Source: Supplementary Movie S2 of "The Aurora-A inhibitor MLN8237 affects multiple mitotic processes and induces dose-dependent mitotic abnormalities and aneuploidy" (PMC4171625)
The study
The authors treat human U2OS osteosarcoma cells with MLN8237, a small-molecule inhibitor of the mitotic kinase Aurora-A, at a range of doses (5-250 nM), and follow single cells through mitosis and afterwards. Cells were held at G1/S with thymidine, released, and given the drug 6 hours later.

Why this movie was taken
It is one of a set following individual cells live through mitosis, in control or drug-treated cultures; this one is most likely drug-treated, dose not stated. It is a single panel of transmitted light (differential interference contrast, 40x objective), with no fluorescent marker, so grey levels show relief and not a labelled molecule. Frames are 5 min apart; the printed clock runs from 0 to 230 min. Scale bar 10 µm.

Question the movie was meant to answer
How does a cell in this culture go through mitosis, how long does it take, and what is present afterwards?

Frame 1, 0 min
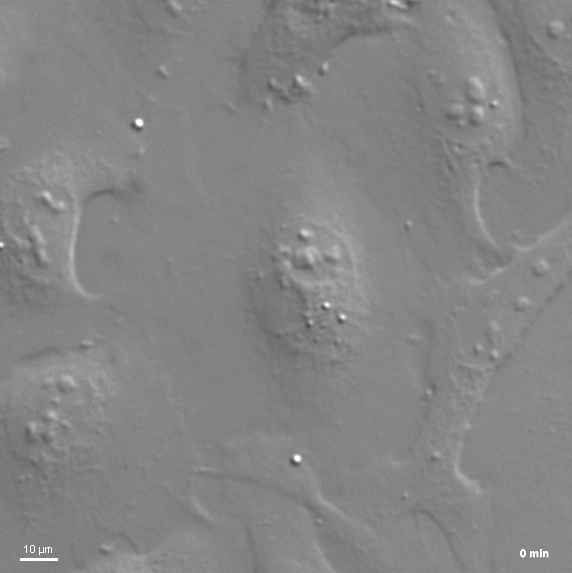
The U2OS cell at the centre of the field is still in interphase, probably late G2 given the thymidine release. It lies flat and spread, so thin that its margins barely register in DIC, and a curved nuclear boundary still encloses several raised bodies, most likely nucleoli. Since nucleoli normally disassemble during prophase, the cell has not gone far into mitosis, if it has begun at all. Refractile granules, probably lipid droplets or lysosomes, crowd the cytoplasm beside the nucleus. A smooth, granule-poor area next to them could be another nuclear lobe or just organelle-free cytoplasm; relief alone cannot decide. The neighbours are also spread, with nucleolus-like bodies and no mitotic rounding.

Normally such a cell rounds up, dismantles its nuclear envelope, builds a bipolar spindle, aligns its chromosomes, and divides once the spindle checkpoint is satisfied. Aurora-A helps centrosomes mature and separate and, activated by TPX2, helps microtubules assemble and poles stay focused. Inhibiting it is known to give delayed, monopolar or disorganised spindles, with outcomes that depend on dose. The movie asks whether this cell, probably exposed to MLN8237, can divide, how long it takes, and whether the products have normal nuclei. Without a label, spindle defects must be inferred from chromosome and cell shape.

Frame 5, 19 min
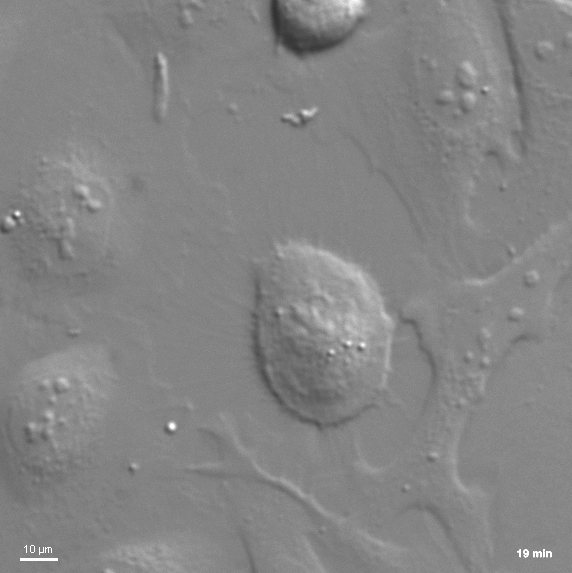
The central U2OS cell has entered mitosis, so any Aurora-A inhibition here has not blocked entry. Its nucleoli lose definition over the first 10 minutes, as expected when Cdk1 activity shuts down rRNA synthesis, so it was probably already in early prophase at time zero. By 14 min its nucleus stands up as a sharply bounded dome with coarse folds inside, probably condensing chromosomes, while the cell margin pulls inward. By 19 min that boundary is gone and irregular bodies lie mid-cell, so the nuclear envelope probably broke down between 14 and 19 min, giving an approximate start for timing mitosis.

Rounding is fast. The margin draws in to a thick edge fringed with fine retraction fibres, which keep the cell tethered. In other cells, adhesion disassembly, RhoA-driven cortical actomyosin and osmotic pressure power this step. No metaphase plate is visible yet, normal this early.

The neighbour above, still spread at time zero, rounded first, by 10 min, probably also entering mitosis after the synchronised release.

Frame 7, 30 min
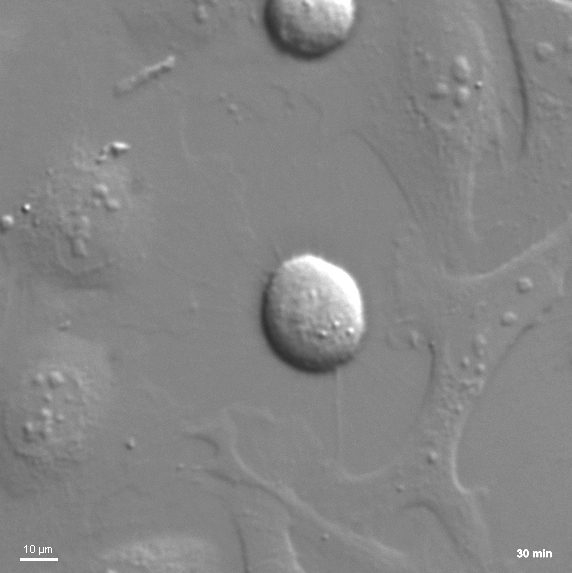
The central U2OS cell has almost finished rounding, so Aurora-A inhibition, if present, has not stopped its cortex from remodelling. Its footprint shrinks from about 36 × 50 µm at 19 min to 30 × 36 µm at 25 min, then only to about 27 × 31 µm by 30 min. This slowing is expected as adhesions run out and cortical tension comes to balance internal pressure; the steeper edge relief shows the cell has grown taller. A few retraction fibres remain, including perhaps the long thread toward the neighbouring margin. In HeLa cells, such fibres anchor the cell and help orient the spindle.

Inside, the coarse chromosome-like bodies no longer stand out, leaving only faint central relief and the refractile granules to one side. The thicker cell may be hiding the chromosomes, so no plate or spindle shape can be read. At roughly 11–16 min after probable envelope breakdown, an unresolved plate is not yet evidence of delay. The neighbour above also remains round and undivided.

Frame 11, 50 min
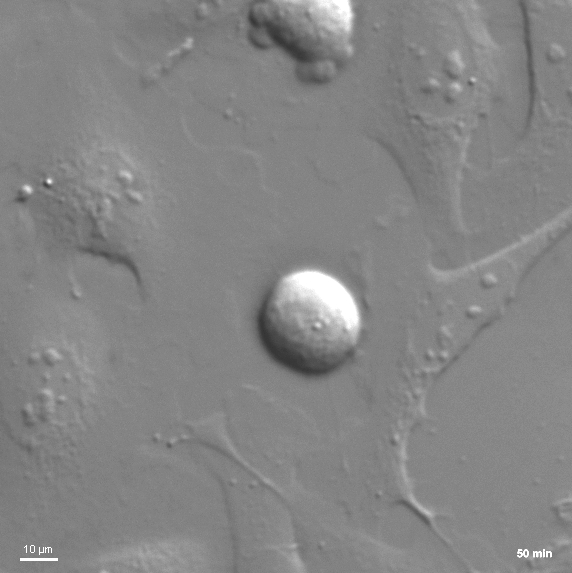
The central U2OS cell is holding in mitosis, probably prometaphase or metaphase, while the spindle checkpoint waits for its chromosomes to attach. It completes rounding by about 40 min, then stays near 26 × 28 µm, with no elongation or furrow to signal anaphase or cytokinesis. The long thread fades and is no longer resolved by 50 min, so this retraction fibre has probably detached or thinned. The refractile granules shift toward mid-cell, but no plate or spindle shows. About 31–36 min after probable envelope breakdown, this is still compatible with an ordinary mitosis, so it does not yet show a drug-induced delay.

The neighbour above behaves differently: smooth and round through 45 min, it has large blebs by 50 min, at least 40 min after rounding. Actomyosin pressure is probably pushing out weakened cortex, as commonly happens at anaphase and cytokinesis. Early cell death could also bleb, and with part of the cell out of view and no furrow visible, its fate is undecided.

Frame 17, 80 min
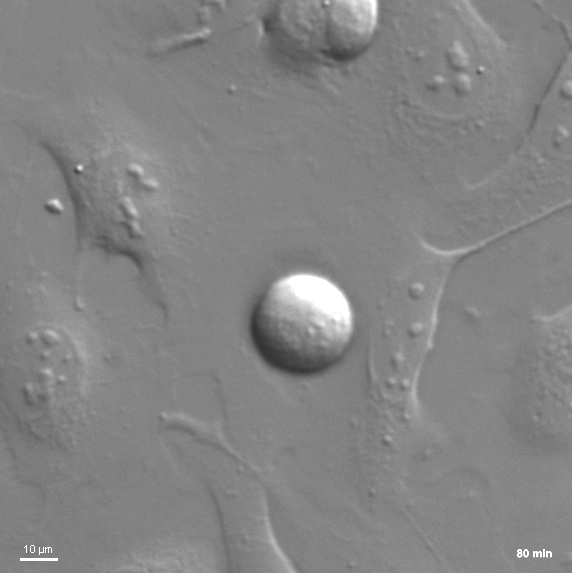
The central U2OS cell is still held in mitosis, most likely by a spindle checkpoint that some unattached chromosomes keep active. It stays round at about 27 µm across, without elongation, furrow or blebs, so its cortex shows no sign of mitotic exit. Now roughly 61–66 min have passed since probable envelope breakdown, whereas two control (DMSO) U2OS cells filmed in the same series furrowed only about 26 and 40 min after their margins were first seen drawn in. A delay is therefore likely, and Aurora-A inhibition could cause one through poor spindle assembly, but one cell of unknown dose cannot prove it. No plate or spindle is resolved. One control shows a clear edge-on plate in the same optics and the other only a faint band, so a tilted plate could still be hidden here.

The neighbour above settles the earlier doubt in favour of mitotic exit. Its blebbing body becomes two-lobed by 55–60 min, and the blebs subside as a deep cleft separates two smooth lobes. By 75–80 min one lobe is flattening and respreading, which argues against early death. It furrowed about 45 min after rounding, so exit is possible in this culture, though with part of the cell out of view, complete separation and normal chromosome segregation remain unproven.

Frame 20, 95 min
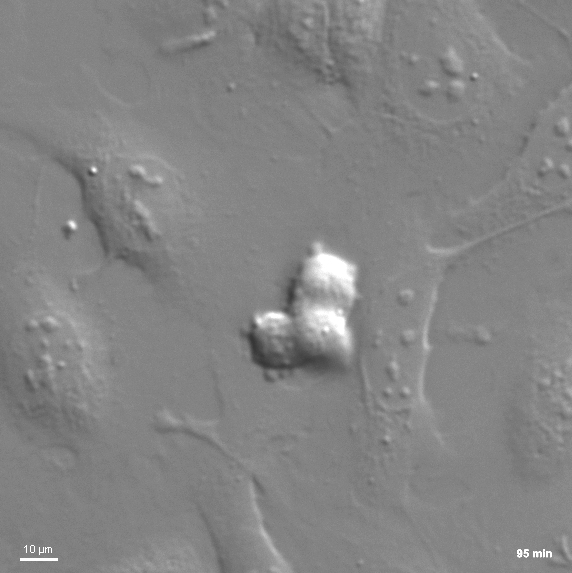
The central U2OS cell leaves mitosis abruptly and begins splitting in three instead of two. Still smooth and nearly round at 90 min, by 95 min it has three lobes in an L, with one constriction on each side of the middle lobe and small blebs on the outer two. At mitotic exit APC/C normally destroys cyclin B and securin; RhoA-driven actomyosin then cuts furrows between separating chromosome sets, while pressure blebs the polar cortex. Two furrows therefore suggest a tripolar anaphase, probably from a spindle with an extra pole. In U2OS cells, Aurora-A inhibition is known to fragment poles [PMC3226445], but extra centrosomes could do the same. Large unstable cortical bulges remain possible because no chromosomes are resolved, and neither furrow is seen to finish.

Exit comes roughly 71–81 min after probable envelope breakdown. Counted from the first drawn-in margin, furrowing takes about 76 min, against 26 and 40 min in two control cells, so exit was probably delayed. The checkpoint may at last have been satisfied, but multipolar cancer cells can also enter anaphase with checkpoint protein still on some centromeres [PMC2289843].

The neighbour's two lobes flatten side by side, supporting its two-way division.

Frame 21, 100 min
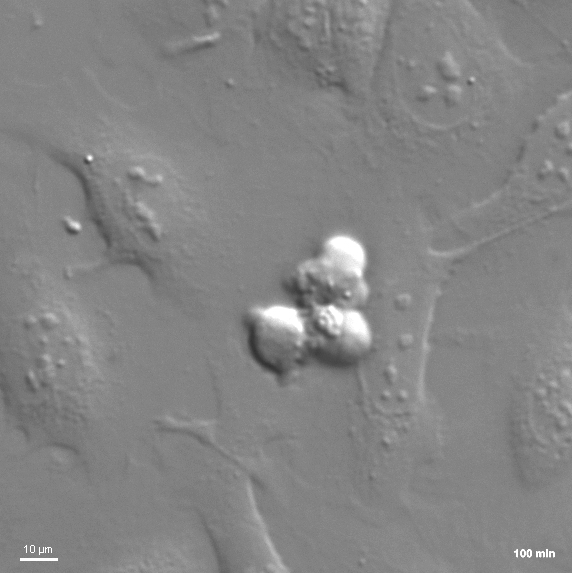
The central U2OS cell deepens both furrows within 5 minutes, strengthening the case for three-way cytokinesis. Its three lobes, now grouped in a rough triangle, are each about 14-17 µm across, apart from a large bulge on the upper one. Only a narrow, granular neck seems to join the left lobe to the others, and a sharp cleft cuts between the upper and lower right lobes. Actomyosin rings are probably tightening where three spindle poles placed overlapping midzones. Granules now crowd the junction, perhaps swept inward as the furrows squeeze cytoplasm.

The same contraction raises pressure. The small outer blebs give way to a smooth, nearly granule-free bulge about 10 µm wide on the upper lobe, probably cytoplasm pushed through weakened cortex and leaving organelles behind. The smooth cap on the lower right lobe may be similar, so not every smooth dome is a daughter cell. No lobe has clearly separated, and chromosomes remain unresolved, so furrows could still regress.

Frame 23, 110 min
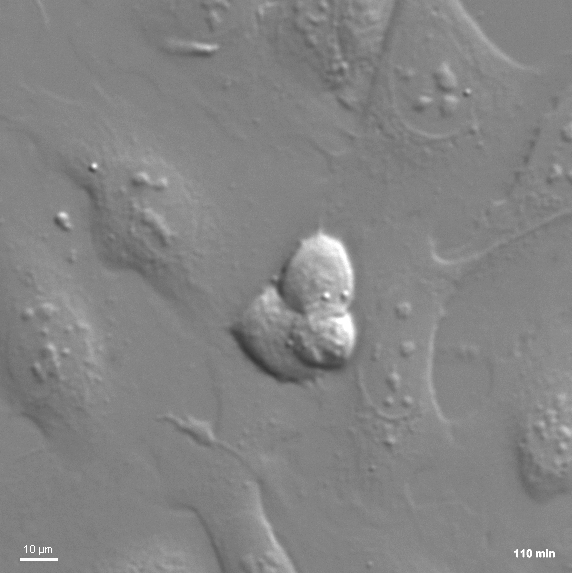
The three lobes of the central U2OS cell turn from furrowing to early respreading, as if each were becoming a daughter cell. By 105 min the upper lobe's bulge has merged into a smooth oval, so it was a transient bleb rather than a fourth product. Myosin-driven recoil and cytoplasm flowing back in probably restored an even cortex as contraction eased.

By 110 min the left lobe is flattest, about 23 µm across with a pointed corner and ragged margin, and the upper lobe sends a fine spike from its tip. As Cdk1 activity falls, integrin adhesions and Rac-driven protrusion normally return. The lower right lobe stays compact, about 16 µm and granular, so the products are unequal in size and pace, as a multipolar division could leave them.

The clefts persist, favouring three-way cytokinesis. But the left lobe now overlaps the lower right one, hiding any bridge, so complete separation is unproven. No nuclei are clear yet.

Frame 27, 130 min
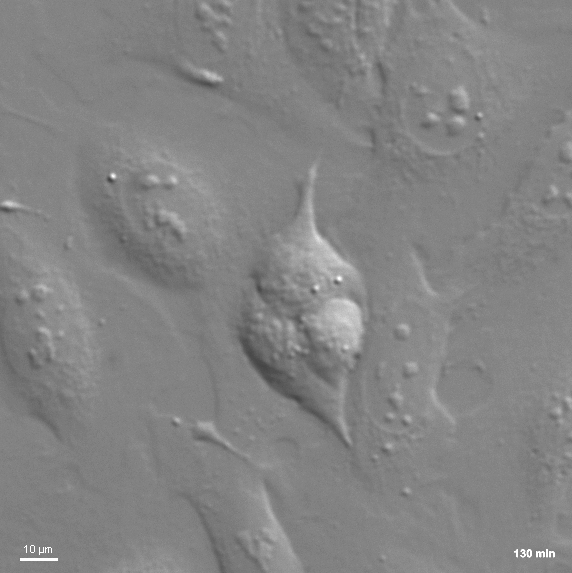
Two of the three products of the central U2OS cell are polarising as they respread, restoring the adhesion and traction of interphase. The upper lobe extends a cone with a spiky tip by 115 min, which broadens at its end by 120 min and then narrows into a process about 20 µm long by 130 min. The left lobe first probes outward on two sides, withdraws its outer point by 120 min and builds a tail away from the upper lobe. Protrusions probably compete for Rac-driven actin and new adhesions. In ordinary divisions, such opposed pulling stretches the intercellular bridge, but it need not speed separation: in HeLa cells tension on the bridge inhibits the final cut, which depends on ESCRT proteins [PMC9730121].

The lower right product lags, still a rounded dome about 15 µm across with small marginal blebs late on. It may have inherited less cytoplasm or fewer adhesions, or be held between its spreading siblings.

Boundaries between the bodies remain, but all three now fit within one spindle-shaped outline and the upper cleft has become shallower. Flattening or partial furrow regression could explain this. Without clear nuclei, three separate daughters are still unproven.

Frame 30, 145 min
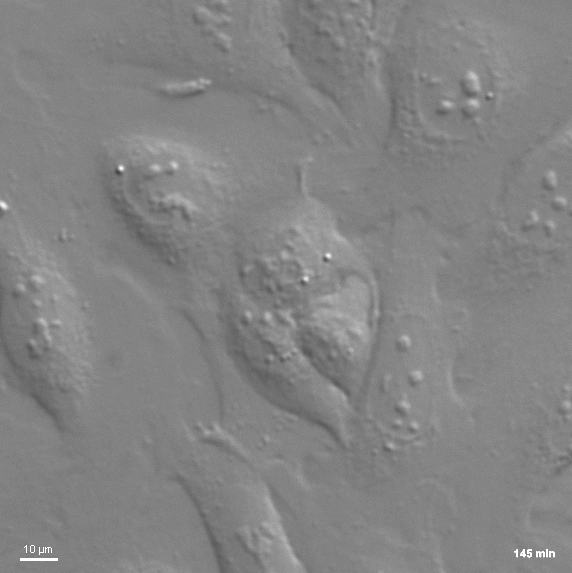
The lagging third product now spreads too, so its delay was temporary and it can rebuild adhesions like its siblings. Its rounded dome starts to flatten by 140 min, and by 145 min it is a wedge over 30 µm long, with a smooth lamella fanning from its granular body, probably driven by Rac-dependent actin assembly. A sharp cleft now runs along its border with the left product, supporting a real cell boundary there.

The upper product's tip stays anchored while its body spreads toward it, so the process shortens from about 20 to 10 µm.

Its boundary with the left product, however, is fading, and the notch at their outer margin is nearly gone. Overlapping thin margins could hide a border, but this furrow may be regressing, which would leave two cells, one binucleate. Curved relief around small bodies in the upper product may be a reforming nucleus with nucleoli, though cytoplasmic granules could look similar. Nuclear number remains unresolved.

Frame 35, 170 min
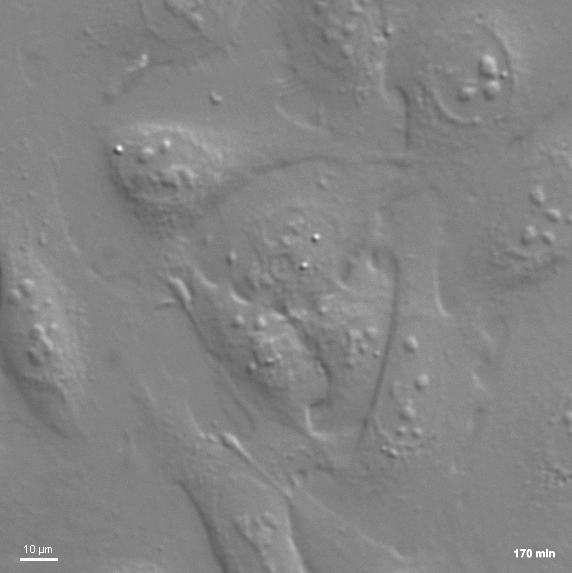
The upper product is spreading as an interphase-like cell, and its boundary with the left product has re-emerged. Its narrow process is absorbed into a broad lamella by about 155 min, and by 170 min the leading edge probably forms a thin arc nearly 50 µm across, as expected when Rac-driven actin assembly and new adhesions replace mitotic cortical tension.

As the bodies pull apart, notches open on both sides of the upper product by 159 min and a curved border separates it from its siblings. I suggested this furrow might be regressing; the fading was more likely overlap of thin margins. Three-way cytokinesis is now better supported, although a granular junction where all three meet could still hide bridges.

The left product's tail broadens, and the lower right one flattens along its neighbour. In the upper product, a ring about 5 µm wide beside a fainter, larger outline may be a micronucleus next to a nucleus, though a vacuole or nucleolus remains possible.

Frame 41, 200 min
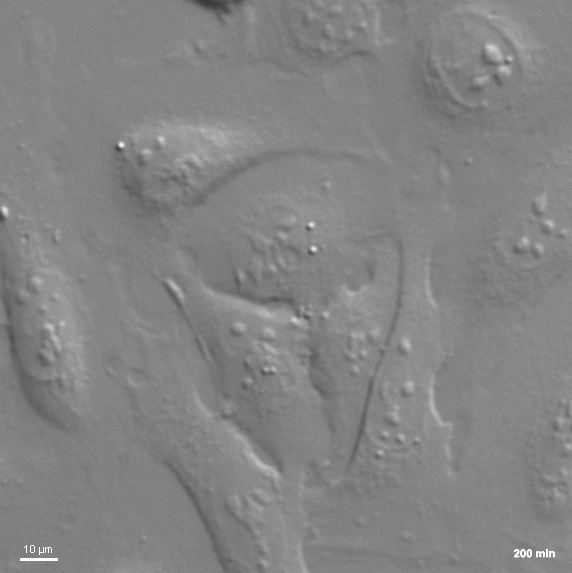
The three products are settling into separate interphase-like cells, and the furrow I once suspected of regressing has held for about 105 minutes after division began. The border between the upper and left products straightens from a notched curve into a sharp, continuous edge nearly 30 µm long by 200 min, as expected when each cell's cortical actin and adhesions pull its margin taut. The cleft between the left and lower right products also persists. Between the upper and right products, a rounded gap is briefly enclosed at about 180 min, then altered as their margins shift, so this boundary is less clean.

Small granules still cluster where all three meet. They may be organelles or midbody remnants at a shared bridge, so abscission remains unproven.

The left product spreads away from its siblings toward the advancing edge of a neighbour. In the upper product, the roughly 5 µm ring persists, making a transient vacuole less likely and a micronucleus or small nuclear lobe more plausible. The other two have nucleolus-like bodies, but no clear nuclear outlines.

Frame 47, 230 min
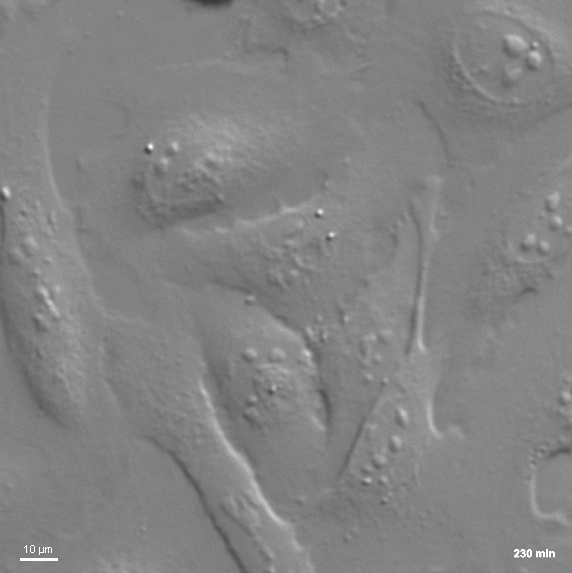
The left product now behaves as an independent cell: its outer margin withdraws from 204 to 215 min, leaving thin strands and a gap beside the upper product, then a smooth lamella refills that side by 225–230 min. Contact with the nearby cell may have triggered this recoil, but weak new adhesions giving way under actomyosin tension would look similar. Its borders survive the pull, so they are probably true cell boundaries.

The upper product repolarises, its broad arc collapsing into a concave, spiky edge while it spreads sideways above the left product.

The upper and right products also pull apart along part of their contact. An opening between them is enclosed again by 215 min and widens to about 10 µm by 225 min, while a row of small granules runs from it to the three-way junction by 220 min. This is as expected if two margins meet there, and makes a wholly regressed furrow less likely. By 230 min lamella has refilled the opening, leaving a faint outline, and their border is hard to follow. A bridge at the junction or partial regression could still join them.

All products survive about 135 min after the apparent tripolar anaphase began, each with its own nucleolus-like bodies. Whether all three are fully cut apart, and whether the upper product's ring-like outlines include a micronucleus, needs membrane and DNA labels.

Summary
The central U2OS cell rebuilds its cortex and cytoskeleton to divide, then reverses those changes to spread again. Flat at 0 min, it loses its nucleoli over about 10 min and probably its nuclear envelope between 14 and 19 min, as expected when Cdk1 drives mitotic entry. It draws in its margins and is round by about 40 min, probably through adhesion loss, cortical tension and osmotic pressure. It then stays round until 90 min, most likely while the spindle checkpoint waits for chromosomes to attach.

At 95 min two furrows begin cutting it into three lobes, which deepen by 100 min. This probably reflects a tripolar spindle, with actomyosin contracting between three sets of chromosomes. From 110 min the lobes rebuild adhesions and protrusions, and the slowest is spreading by 145 min. All three survive to 230 min. The left product has clear borders; the upper and right products part along a gap that reopens by 215 min, widens to 225 min and is refilled by 230 min. A neighbour, partly out of view, rounded by 10 min and showed two lobes by about 60 min.

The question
The movie answers this largely. The 14–19 min frames suggest envelope breakdown, and 90–95 min marks exit, so mitosis before furrowing lasts roughly 71–81 min. From first drawn-in margin to furrow takes about 76 min, against 26 and 40 min in two cells of the DMSO control movie, which each split in two, and about 45 min from rounding in the neighbour here. The 95 and 100 min frames show three-way furrowing clearly. Three living, spread products with nucleolus-like bodies are present late on, and their gaps favour three cells, but complete abscission is unproven. Spindle poles, chromosome segregation and nuclear number are not resolved. The content matches the paper's listed MLN8237-treated multipolar mitosis, and the drug is known to give U2OS cells extra poles [PMC3226445], so Aurora-A inhibition is a likely cause; one cell at an unstated dose cannot prove it.

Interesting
1. The upper and right products open a gap about 10 µm wide between them at 225 min, yet their border is hard to follow once it refills at 230 min. Two separate cells with overlapping thin margins is the likelier reading, moderate confidence; a bridge or partly regressed furrow remains possible. Membrane and histone markers, followed by photobleaching or dye exchange between the bodies, would test it.

2. The upper lobe pushes out a granule-free bulge about 10 µm wide at 100 min and reabsorbs it by 105 min. It may vent pressure when two furrows contract at once. The bleb itself is fairly certain, its function is a guess; imaging myosin and actin while mildly reducing contractility would test it.

3. The three products respread at different times, the lower right one staying rounded until about 140 min. Unequal cytoplasm, adhesions or chromosome content could explain it. The lag is clear, its cause unknown; volume measurement, paxillin imaging and chromosome counts, with longer tracking, could link inheritance to recovery and survival.

